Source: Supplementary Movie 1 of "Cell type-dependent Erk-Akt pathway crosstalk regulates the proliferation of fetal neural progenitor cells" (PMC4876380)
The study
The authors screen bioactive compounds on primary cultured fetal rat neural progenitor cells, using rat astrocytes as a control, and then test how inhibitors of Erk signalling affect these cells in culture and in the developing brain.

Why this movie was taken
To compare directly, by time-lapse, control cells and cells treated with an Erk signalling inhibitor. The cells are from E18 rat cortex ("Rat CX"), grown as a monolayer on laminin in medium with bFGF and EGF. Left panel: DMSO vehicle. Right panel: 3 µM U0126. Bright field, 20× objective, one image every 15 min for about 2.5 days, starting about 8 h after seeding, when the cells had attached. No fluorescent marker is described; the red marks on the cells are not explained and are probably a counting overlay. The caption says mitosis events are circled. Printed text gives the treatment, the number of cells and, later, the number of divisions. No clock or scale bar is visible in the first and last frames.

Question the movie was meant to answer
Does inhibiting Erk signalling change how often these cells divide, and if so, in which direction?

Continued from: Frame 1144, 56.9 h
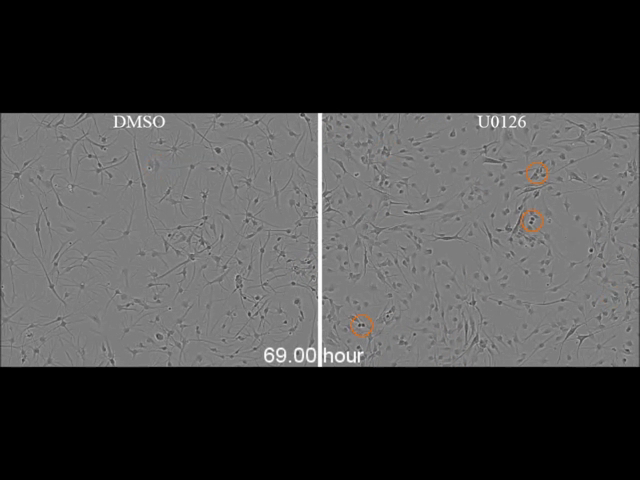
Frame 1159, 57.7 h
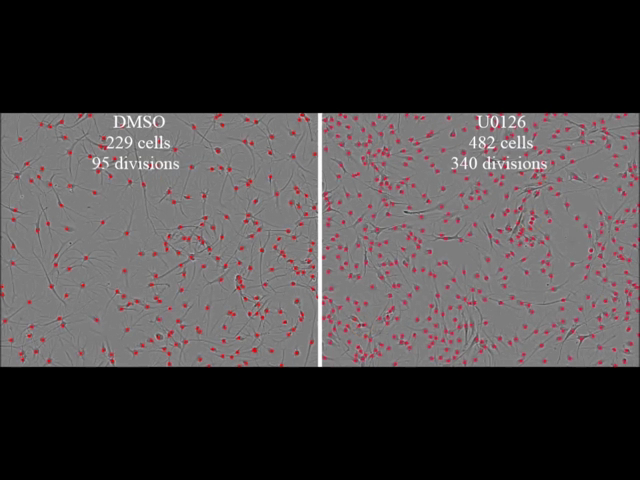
No biological time passes here: the cells hold their 69.00 h positions while the final count is overlaid. That count answers the question: progenitors with MEK blocked divided more. From 97 cells each, 61 h gave 340 divisions and 482 cells under U0126, against 95 and 229 in DMSO, or 3.6 times as many divisions. Allowing for the growing treated population, the rate per cell is roughly 2.3 times higher.

Each culture also has about 40 more cells than its divisions account for (45 and 37). Net migration into the field, missed divisions and the abrupt changes in the control recording could all contribute. Even if every surplus cell came from an unseen division, the totals would be about 385 against 132, still nearly threefold.

Strong bFGF/EGF-driven Erk signalling therefore probably restrains cycling here, perhaps through cell-cycle inhibitors or differentiation. This need not hold in the embryo: deleting Mek1 and Mek2 in mouse cortical radial glia shrinks their pool and the brain, so there Erk supports self-renewal (PMC12850263). Whether U0126 shortens the cycle or keeps more cells in it remains open, as do off-target effects and cell identity, with one field per condition.

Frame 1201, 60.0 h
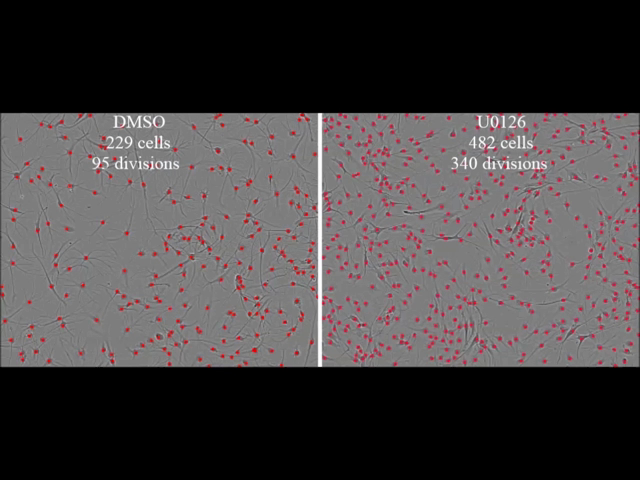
No further biology happens here: the cells in both cultures keep the same positions, processes and counting marks, so this is the 69-hour endpoint held on screen. One treated cell near the field's edge stays round and bright-rimmed throughout, but in a held image that is not evidence of mitotic arrest.

The held totals can be read as population growth. Counting divisions alone, the MEK-inhibited progenitors went through about 2.2 population doublings in 61 h (roughly one per 28 h), against about 1.0 in DMSO (one per 62 h). These are averages over mixed cells, so they cannot separate a shorter cycle from a larger cycling fraction.

Any deaths are hidden in the net counts, so loss and division cannot be fully separated from these totals. The direction still stands: in this pair of fields, blocking MEK-Erk increased division.

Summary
E18 rat cortical progenitors grip laminin and receive bFGF and EGF, which normally activate MEK-Erk alongside other pathways; U0126 blocks MEK. Each field began with 97 cells at 8 h, when treated cells already looked more compact. Both cultures soon divided: cells rounded up, cleaved within about one 15 min interval, and their daughters often re-spread within the hour. Circled mitoses favoured the treated cells early and throughout: about 18 against 8 up to 17 h, 49 against 18 to 28.75 h, 69 against 25 to 40.5 h, and 67 against 13 to 52.25 h, when control divisions dipped; controls then recovered somewhat. Meanwhile control cells, at first the more motile, formed elongated arrays and then a nearly stationary network of star-shaped, branched cells, of which a minority, some of them flat and unbranched, kept dividing. Treated cells became a crowded, still moving population of mostly small, compact cells with a slender minority, and divided until near 69 h. The final totals were 482 cells and 340 divisions with U0126, against 229 and 95 in DMSO. Erk signalling probably restrains cycling under these conditions.

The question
Yes: cells given the Erk-pathway inhibitor divided more often. The movie answers the direction clearly for this pair of fields. The opening frame shows equal starts (97 each), and the final frame shows 3.6 times as many divisions, roughly 2.3 times per cell after allowing for the growing population. The frames at 40.50, 62.75 and 65.25 h show the excess as it arises, although short samples vary. Rapid sphere-to-pair transitions in both cultures, with mitoses marked for about two images in each, argue against slow mitosis explaining it. The control layout changes abruptly a few times (for example at 45.00, 47.00 and 62.75 h), perhaps where recording was interrupted; but even if every surplus cell in both fields came from an unseen division, the ratio would still be nearly threefold. The mechanism is only partly addressed: a shorter cycle and a larger cycling fraction both fit. There is one field per condition, no Erk readout and no identity marker, so replication and off-target effects remain open. In the mouse embryo, losing Mek1 and Mek2 shrinks the radial glial pool (PMC12850263), so the result may depend on these culture conditions.

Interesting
1. Control cells went from restless to nearly fixed as they branched, while treated cells started calmer and kept moving. Full Erk signalling may first speed migration and later favour a settled, differentiated state, perhaps glial or neuronal. I am fairly sure of the crossover in motility, but not of its cause or of fate. The division excess was present before branching, so it may be a separate effect. Single-cell tracking with nestin, GFAP and βIII-tubulin staining, plus inhibitor washout, would test it.

2. Both cultures are mixed. At 64.50–65.25 h and again at 68.25–69.00 h, a dividing control cell began as a pale, flat cell among branched neighbours that did not change; treated cells fall into a compact majority and a slender or branched minority, some of which remodelled without visibly rounding. These could be different lineages or different states of the same cells. I am fairly sure of the mixture, unsure of its cause. A FUCCI cell-cycle reporter, followed by marker staining, could separate these.

3. Treated mitoses came in bursts, with eight newly circled at 64.00 h. From one 15 min image to the next, however, the counts vary little more than chance predicts; only slower swells over about two hours hint at shared timing, through kinship or plating. My confidence in real synchrony is low. Complete lineage trees, compared with randomised division times across replicate fields, would decide.

